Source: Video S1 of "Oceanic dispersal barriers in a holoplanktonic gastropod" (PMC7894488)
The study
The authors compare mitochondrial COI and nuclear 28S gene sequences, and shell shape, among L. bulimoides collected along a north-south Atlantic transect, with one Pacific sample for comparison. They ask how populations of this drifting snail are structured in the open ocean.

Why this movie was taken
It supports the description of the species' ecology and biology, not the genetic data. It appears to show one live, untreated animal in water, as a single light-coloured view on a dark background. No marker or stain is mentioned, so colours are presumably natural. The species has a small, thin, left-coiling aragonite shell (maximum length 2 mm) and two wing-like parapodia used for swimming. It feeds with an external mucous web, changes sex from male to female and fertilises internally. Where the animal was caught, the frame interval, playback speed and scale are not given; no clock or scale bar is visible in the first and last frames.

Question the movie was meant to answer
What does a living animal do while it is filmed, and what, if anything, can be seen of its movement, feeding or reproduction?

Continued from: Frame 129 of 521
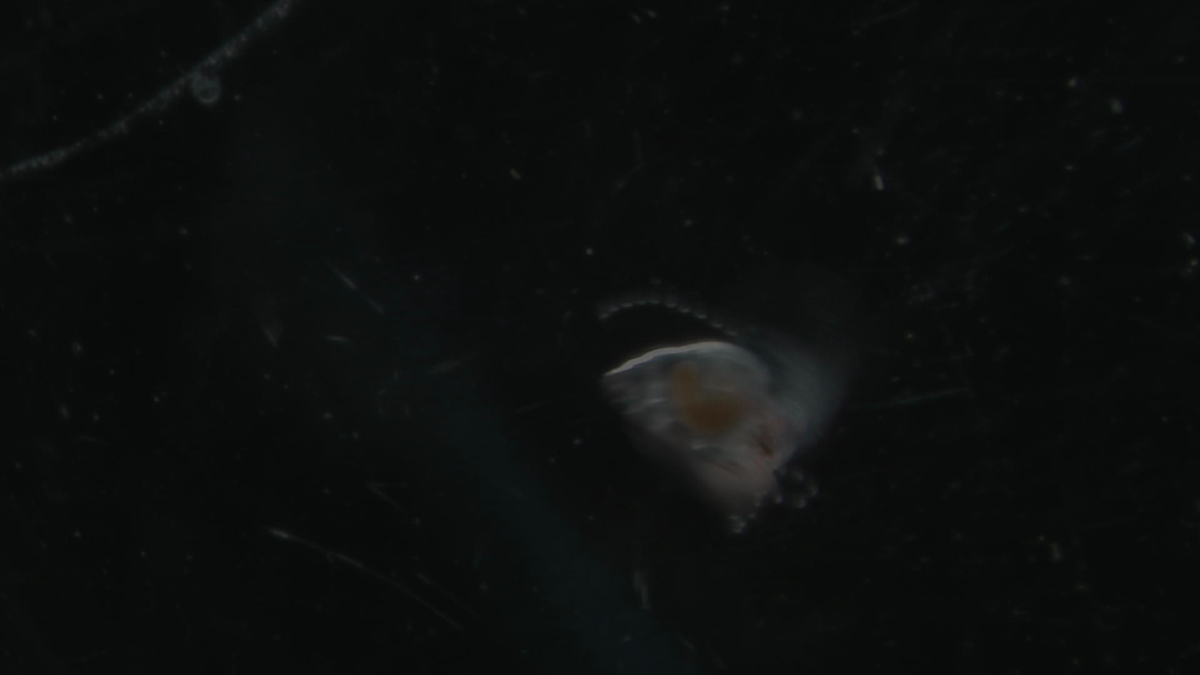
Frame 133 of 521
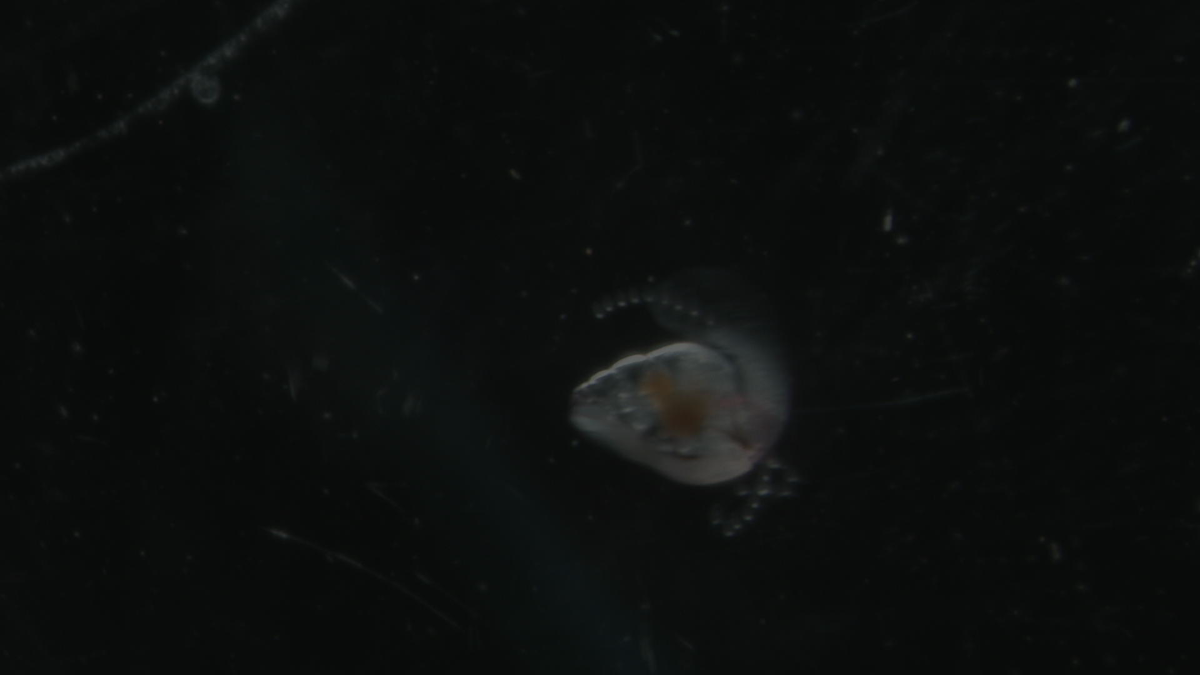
The snail moves from rapid swimming into a slower recovery: its body slides apex-first by only about a sixth of a shell length and slows, as expected if drag is damping the recoil. The stepped bright rim now resolves into whorl outlines running to the apex, confirming it as the shell edge. One parapodium sweeps toward the apex faster than the body moves, so its muscles are probably still repositioning it, although lagging water could also push this flexible wing. Its transparent outer paddle passes across the bead row, and beads remain visible through or in front of it.

The pinkish lobe loses its point and settles into a smooth contour along the shell, as expected if the other wing has finished folding back and now lies against it.

The small clusters hardly move as that edge draws away, so they were not tightly glued to its tip. They form branching chains near the head, suggesting a mucous connection. The long row also stays nearly still despite the sweeping wing, so any tether is slack. Neither feeding nor egg release is visible.

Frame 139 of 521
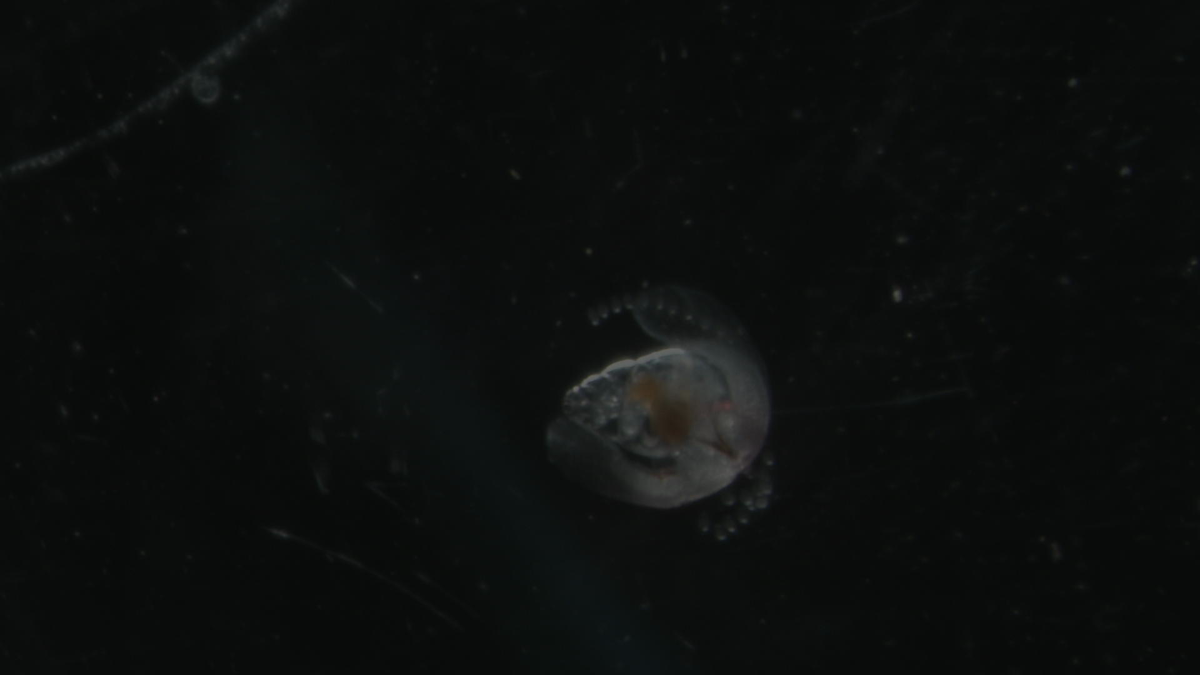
The snail now opens its second parapodium, which had been folded against the shell, while its body nearly stops, sliding only a few percent of a shell length farther apex-first. The pale border along the shell gradually lifts away, and its rounded tip separates from the apex as the whorls behind it become clearer, so that border is the wing itself. The movement is far slower than the stroke and becomes more obvious late in the interval. Relaxing muscle and returning internal fluid pressure may be unfolding it, although residual flow could contribute.

The opposite wing has almost finished its sweep, and its outer paddle now curves steadily beside the bead row, whose free end barely moves. The branching bead cluster instead shifts with the wing-base and head region, which supports a mucous connection there. A reddish spot and dark fold sharpen near the aperture, but they do not establish feeding, and no beads are seen being swallowed or released.

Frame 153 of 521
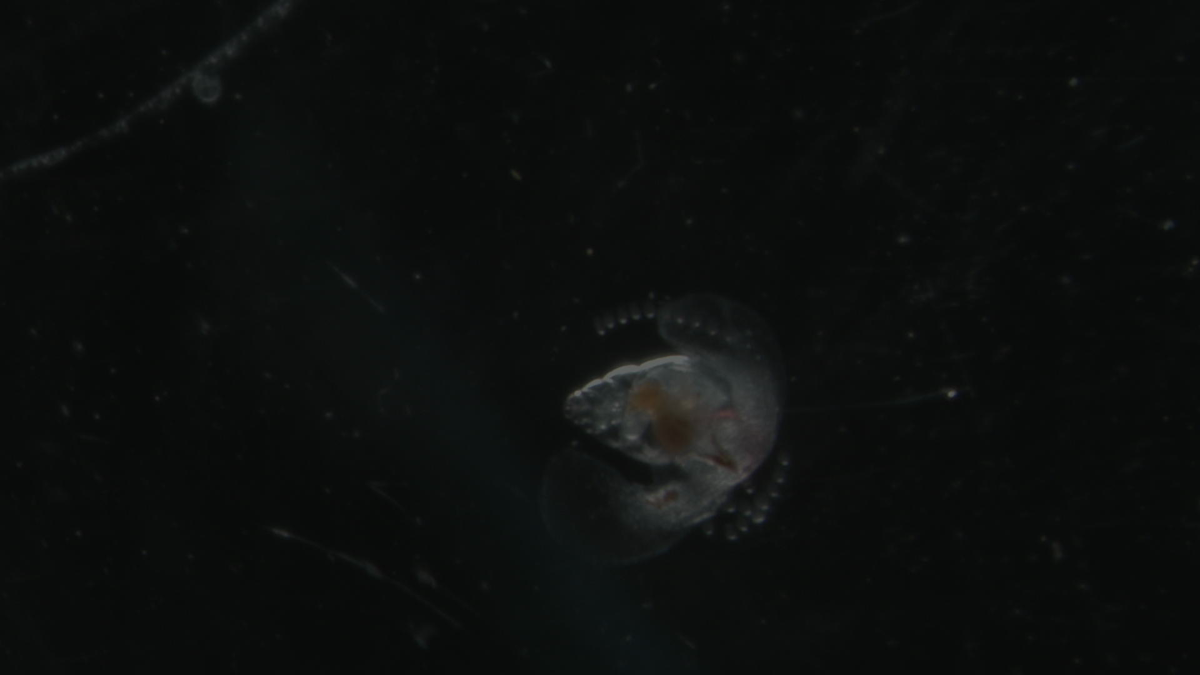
The snail completes most of the unfolding of its second parapodium, returning to the two-winged posture it held before the burst. This wing peels away from the shell at a fairly steady pace, opening a dark gap that reaches the apex, while the shell and visceral mass barely move. The wing's outer part turns from a pale, dense border into a broad, nearly transparent paddle, probably because folded tissue is flattening and turning face-on. With the body almost still, leftover recoil is an unlikely driver; relaxing muscle and internal fluid pressure fit better. A small reddish-brown patch is exposed near the wing base, possibly pigment or foot tissue.

The other wing's edge draws back slightly from the bead row, uncovering more beads while the row hardly follows, so it is not glued to that edge. The head cluster spreads into distinct, evenly beaded lines along the head margin. That order favours eggs in mucous strings over randomly trapped food, but none is seen being laid or eaten.

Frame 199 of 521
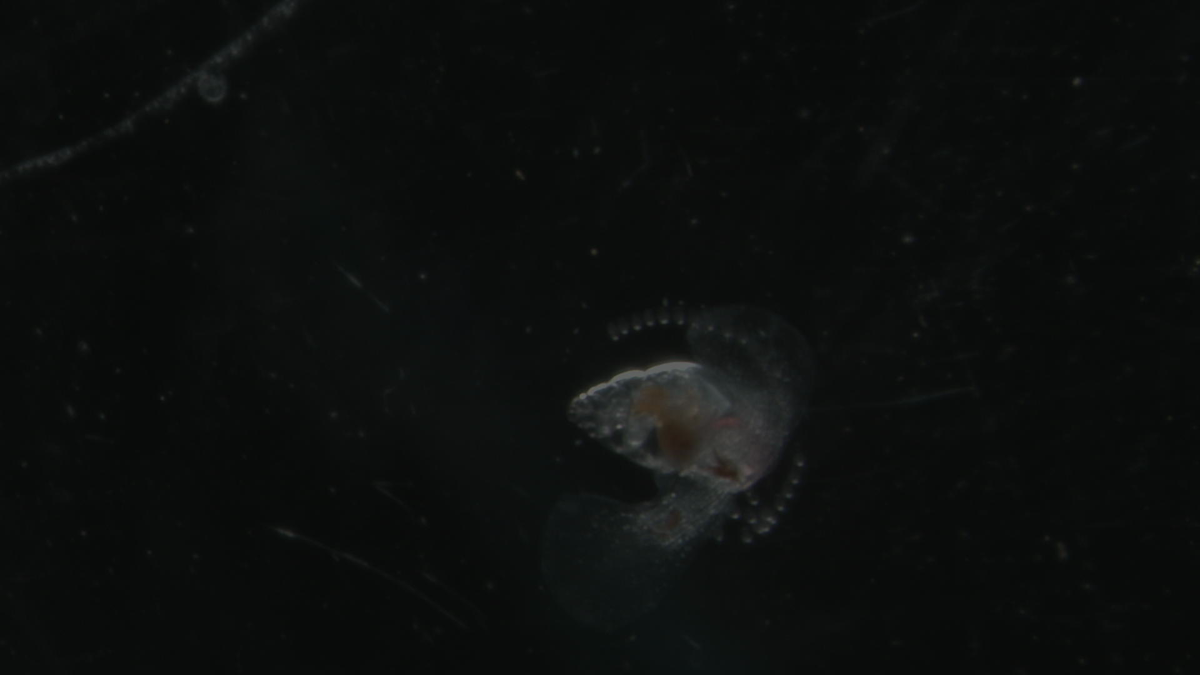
The snail finishes unfolding by swinging both parapodia farther outward, apparently settling back into the resting spread it held before the burst. The wing opposite the bead row travels farthest: it moves away from the shell quickly at first and then ever more slowly, so last time it was less complete than I implied. The shell and visceral mass stay put, which again argues for the animal's own muscle tone and fluid pressure, with the decline in speed probably reflecting wing tissue approaching its resting stretch.

A granular, striated base now links this wing to the aperture. The reddish-brown patch travels with that base, so it belongs to wing or foot tissue rather than to the viscera.

The bead row shifts only slightly as the other wing retreats, exposing more beads, while the head cluster moves outward a little. Both chains keep their spacing, consistent with beads held in mucus strings, with no evident transport toward the mouth or release of new beads.

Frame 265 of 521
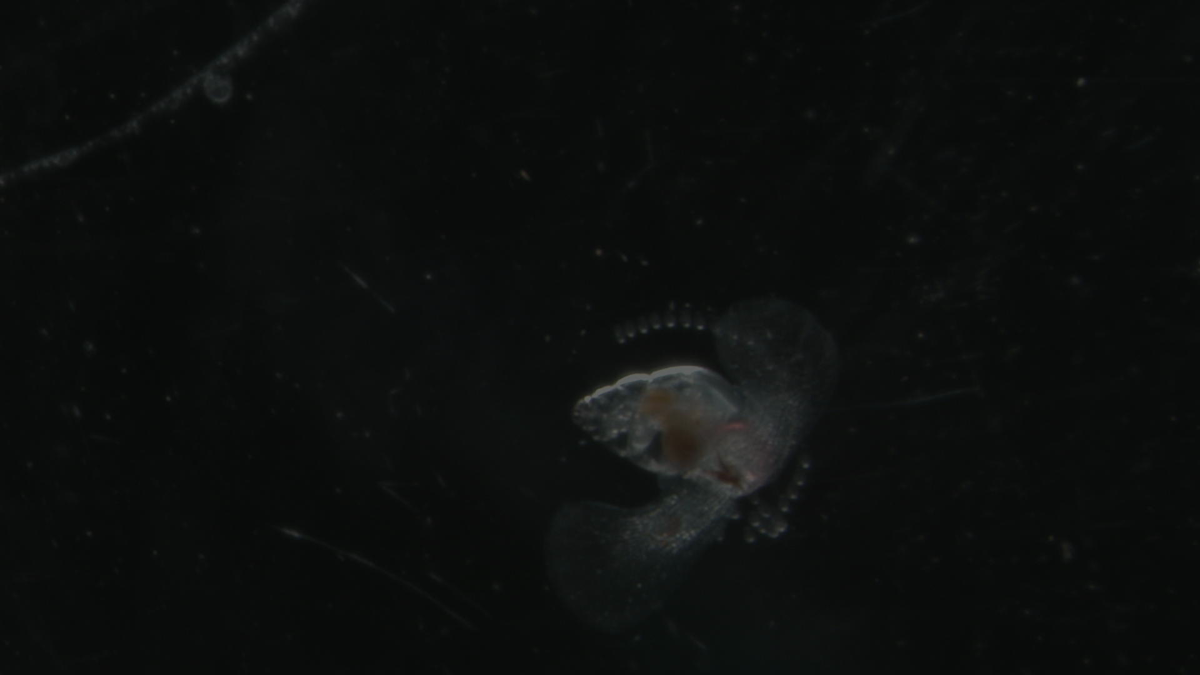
The snail keeps unfolding after its burst, but now the bead-row wing does most of the moving. That parapodium draws slowly and fairly steadily away from the shell, and its outer paddle becomes a distinct rounded lobe. The opposite wing holds nearly still, so it has reached its resting spread. The wings therefore settle one after the other, perhaps because muscle tone and fluid filling recover separately on each side. Shell, viscera and settled specks shift together by a tiny amount, which is drift of the view, so the animal itself rests in place with no stroke or slide.

The bead row keeps its arch and spacing while the wing edge slips out from beside it. Earlier, its near end had moved with this wing; now it does not follow, so any mucous link must be slack or attached elsewhere. The head cluster is also unchanged. This stability gives no sign of ciliary transport, feeding or egg release, and still does not identify the beads.

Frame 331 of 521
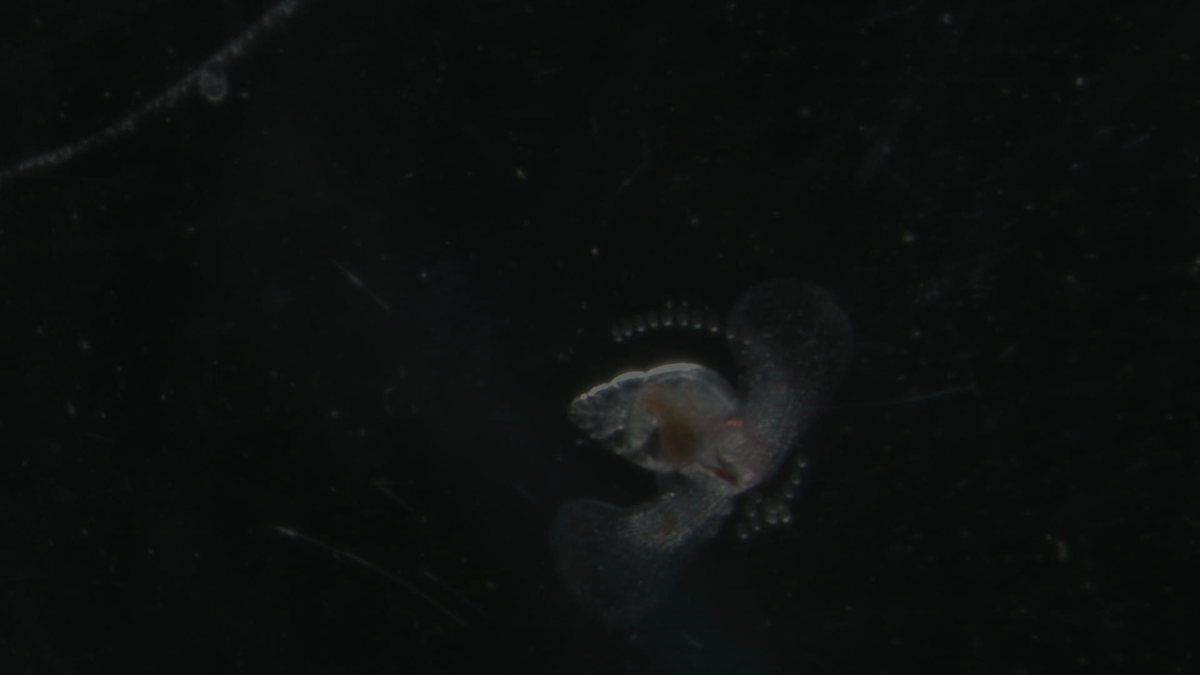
The snail continues its slow recovery after the burst, and the bead-row parapodium still does nearly all of the moving. Its rounded paddle extends farther out, by roughly a seventh of a shell length at a slow, fairly steady pace, while the shell and viscera shift little more than the settled debris does. With no body movement left to push it, this reach probably comes from muscle tone and fluid pressure spreading the wing, although a slow turn of the wing toward face-on would look similar. The opposite wing draws its outer edge in very slightly, so I put it too firmly when I called its resting spread reached; small adjustments of tone continue on that side.

The long bead row keeps its spacing and place as the wing withdraws and uncovers another bead or two, again showing that the wing does not carry it. The head cluster is less rigid. Its outer beads stay put, while some in the middle shift by up to about a bead's spacing and overlap differently, so its chains probably hang in a flexible mucous strand that is slowly relaxing or being pulled. No beads visibly move toward the mouth or are added, so feeding and egg laying remain undemonstrated.

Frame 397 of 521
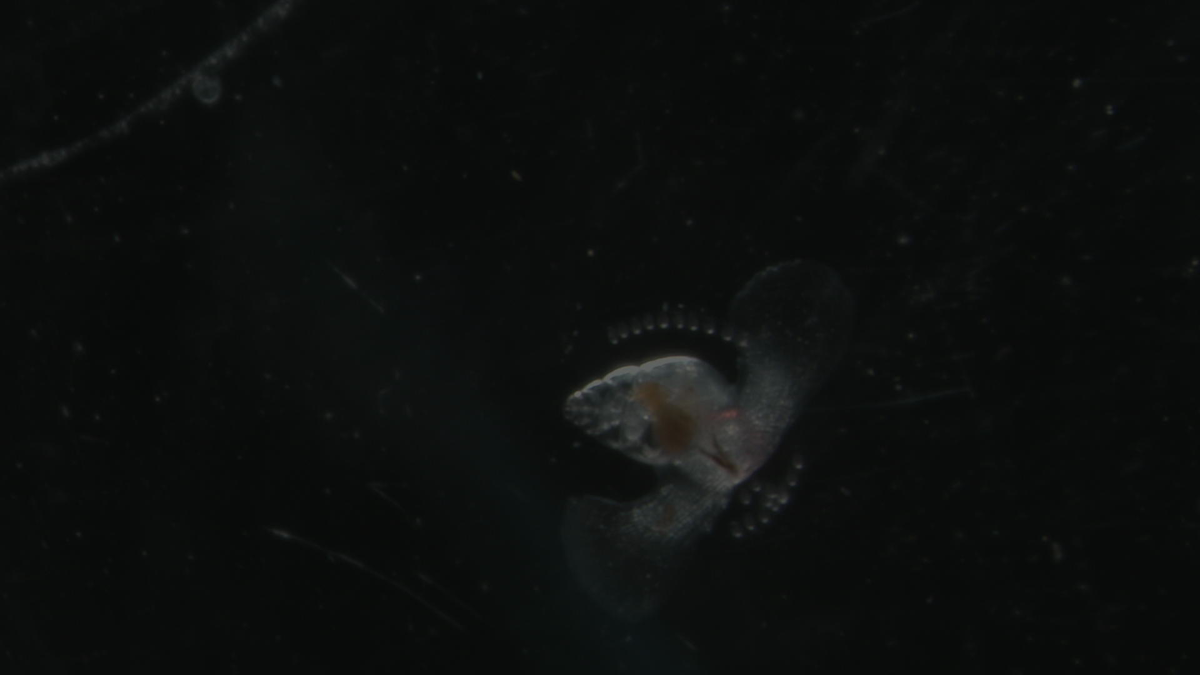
The snail is still trimming its posture without beating, and its two wings now work in opposite directions. The bead-row parapodium keeps reaching outward by about a tenth of a shell length while its outer paddle becomes thinner and more transparent. The opposite parapodium draws in by a similar amount. Its earlier slight inward movement has therefore become a slow trend, probably muscles shortening that wing while fluid and muscle tone stretch the other. A slow roll of the whole animal could produce the same asymmetry.

Once drift of the view is allowed for, the shell and viscera move a few percent of a shell length toward the bead row, so the body is not perfectly still. The long row stays with the settled debris, and the gap between row and shell narrows because the animal shifts. The head cluster splits its behaviour: its outer beads also stay with the debris, but its inner beads shift with the head edge by the same small distance, about seven percent of a shell length. The inner strand is therefore probably held to the head by mucus, and it moves with the head rather than toward the mouth. A further bead appears in the long row as the wing edge clears its near end, so it was probably uncovered rather than laid. Feeding and egg release remain unseen.

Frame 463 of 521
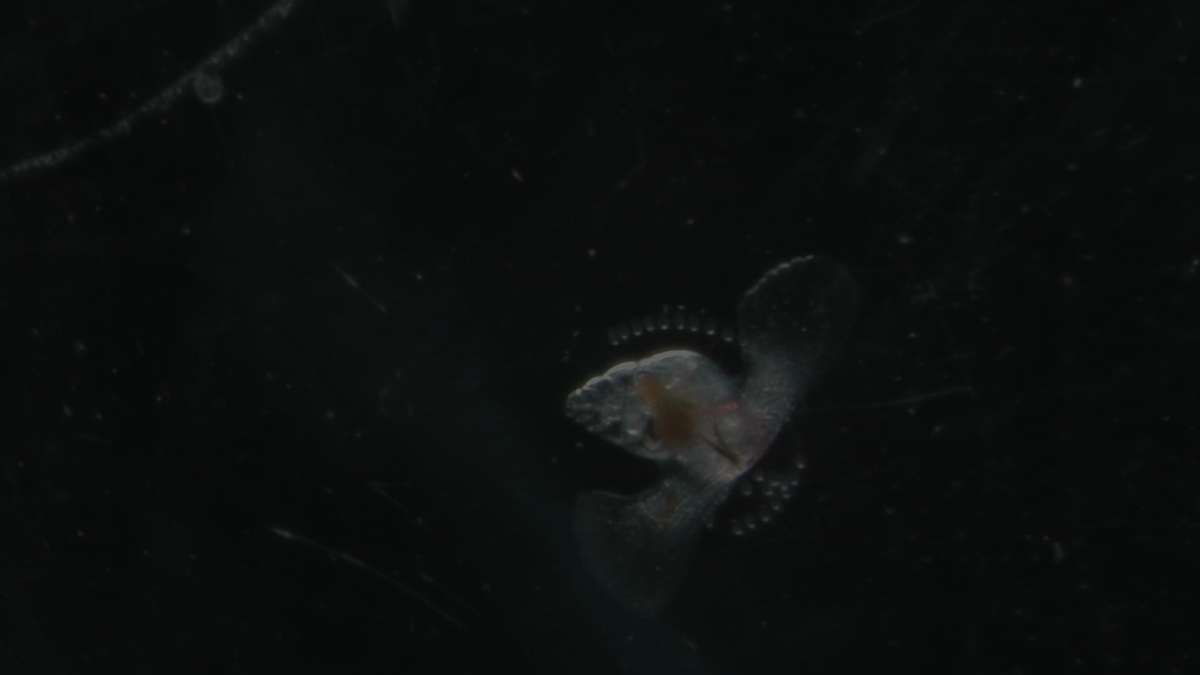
The snail keeps adjusting its posture without a stroke, but the changes are getting smaller. The bead-row parapodium reaches outward by only about a twentieth of a shell length, roughly half its previous change, while the opposite wing keeps drawing in by slightly more. The shell shifts a few percent of a shell length toward the bead row, and the head end shifts a little farther. This supports a slow tilt or roll of the whole animal, so I may earlier have credited too much to separate muscle tone in each wing.

A line of fine specks along the reaching paddle's rim gradually brightens. The rim is probably turning into the light or focus as the wing tilts; the specks could be gland or ciliated cells, or adhering particles.

The long row and the outer beads of the head cluster stay with the settled debris. The inner beads again travel with the head, so a gap opens between the two strands and the outer one shows as a separate, evenly spaced row. The beads that become distinct are therefore more likely spread apart than newly laid. An inner strand fixed to the head and an outer one lying free would explain this. No bead moves toward the mouth.

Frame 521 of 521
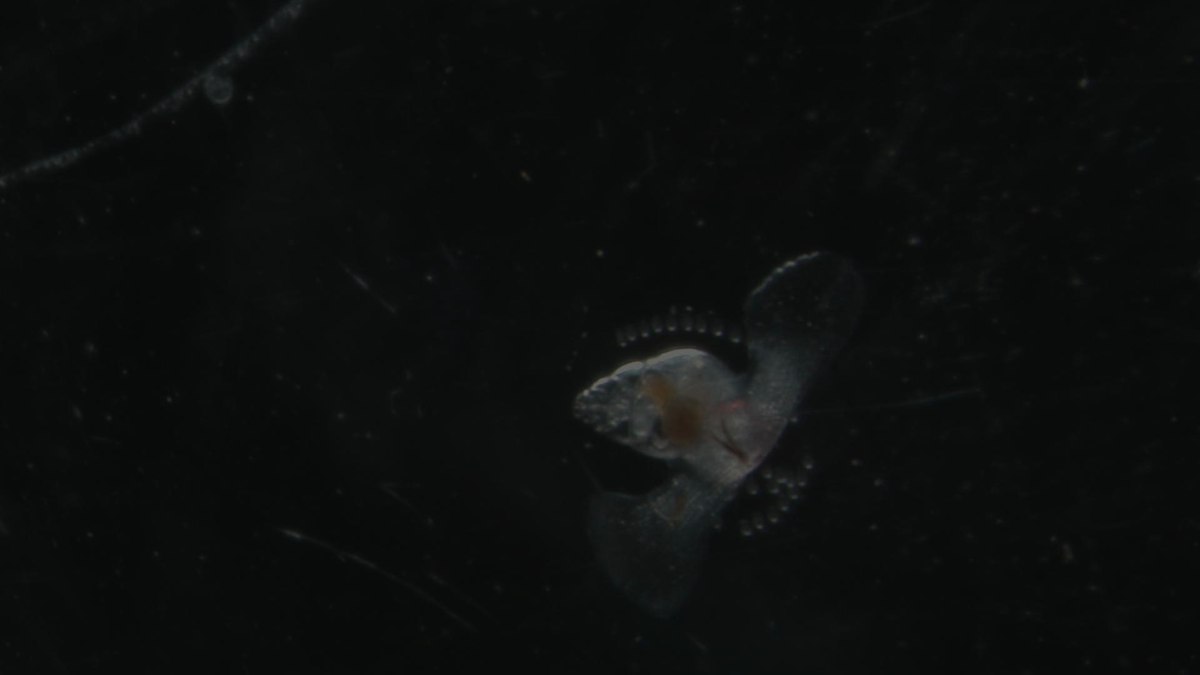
The snail ends the movie in its spread-wing posture, with its slow adjustment almost finished and no new stroke or withdrawal. Once drift of the view is allowed for, the shell, viscera and bead-row parapodium hardly move. The opposite parapodium still draws in its outer edge by a few percent of a shell length. Because the body no longer shifts with it, this remainder fits local wing-muscle tone better than the whole-animal roll I favoured last time, although twisting in depth could still contribute.

Loose flakes pass near the animal, but none is seen being captured. The long bead row and head cluster keep their spacing and position, with no visible transport or addition. Their regular order still makes eggs in mucus plausible, but that is unconfirmed.

Overall, the movie shows brief swimming strokes, one of them carrying the whole body, separated by long rests with slow wing unfolding. It shows neither feeding nor the act of egg laying.

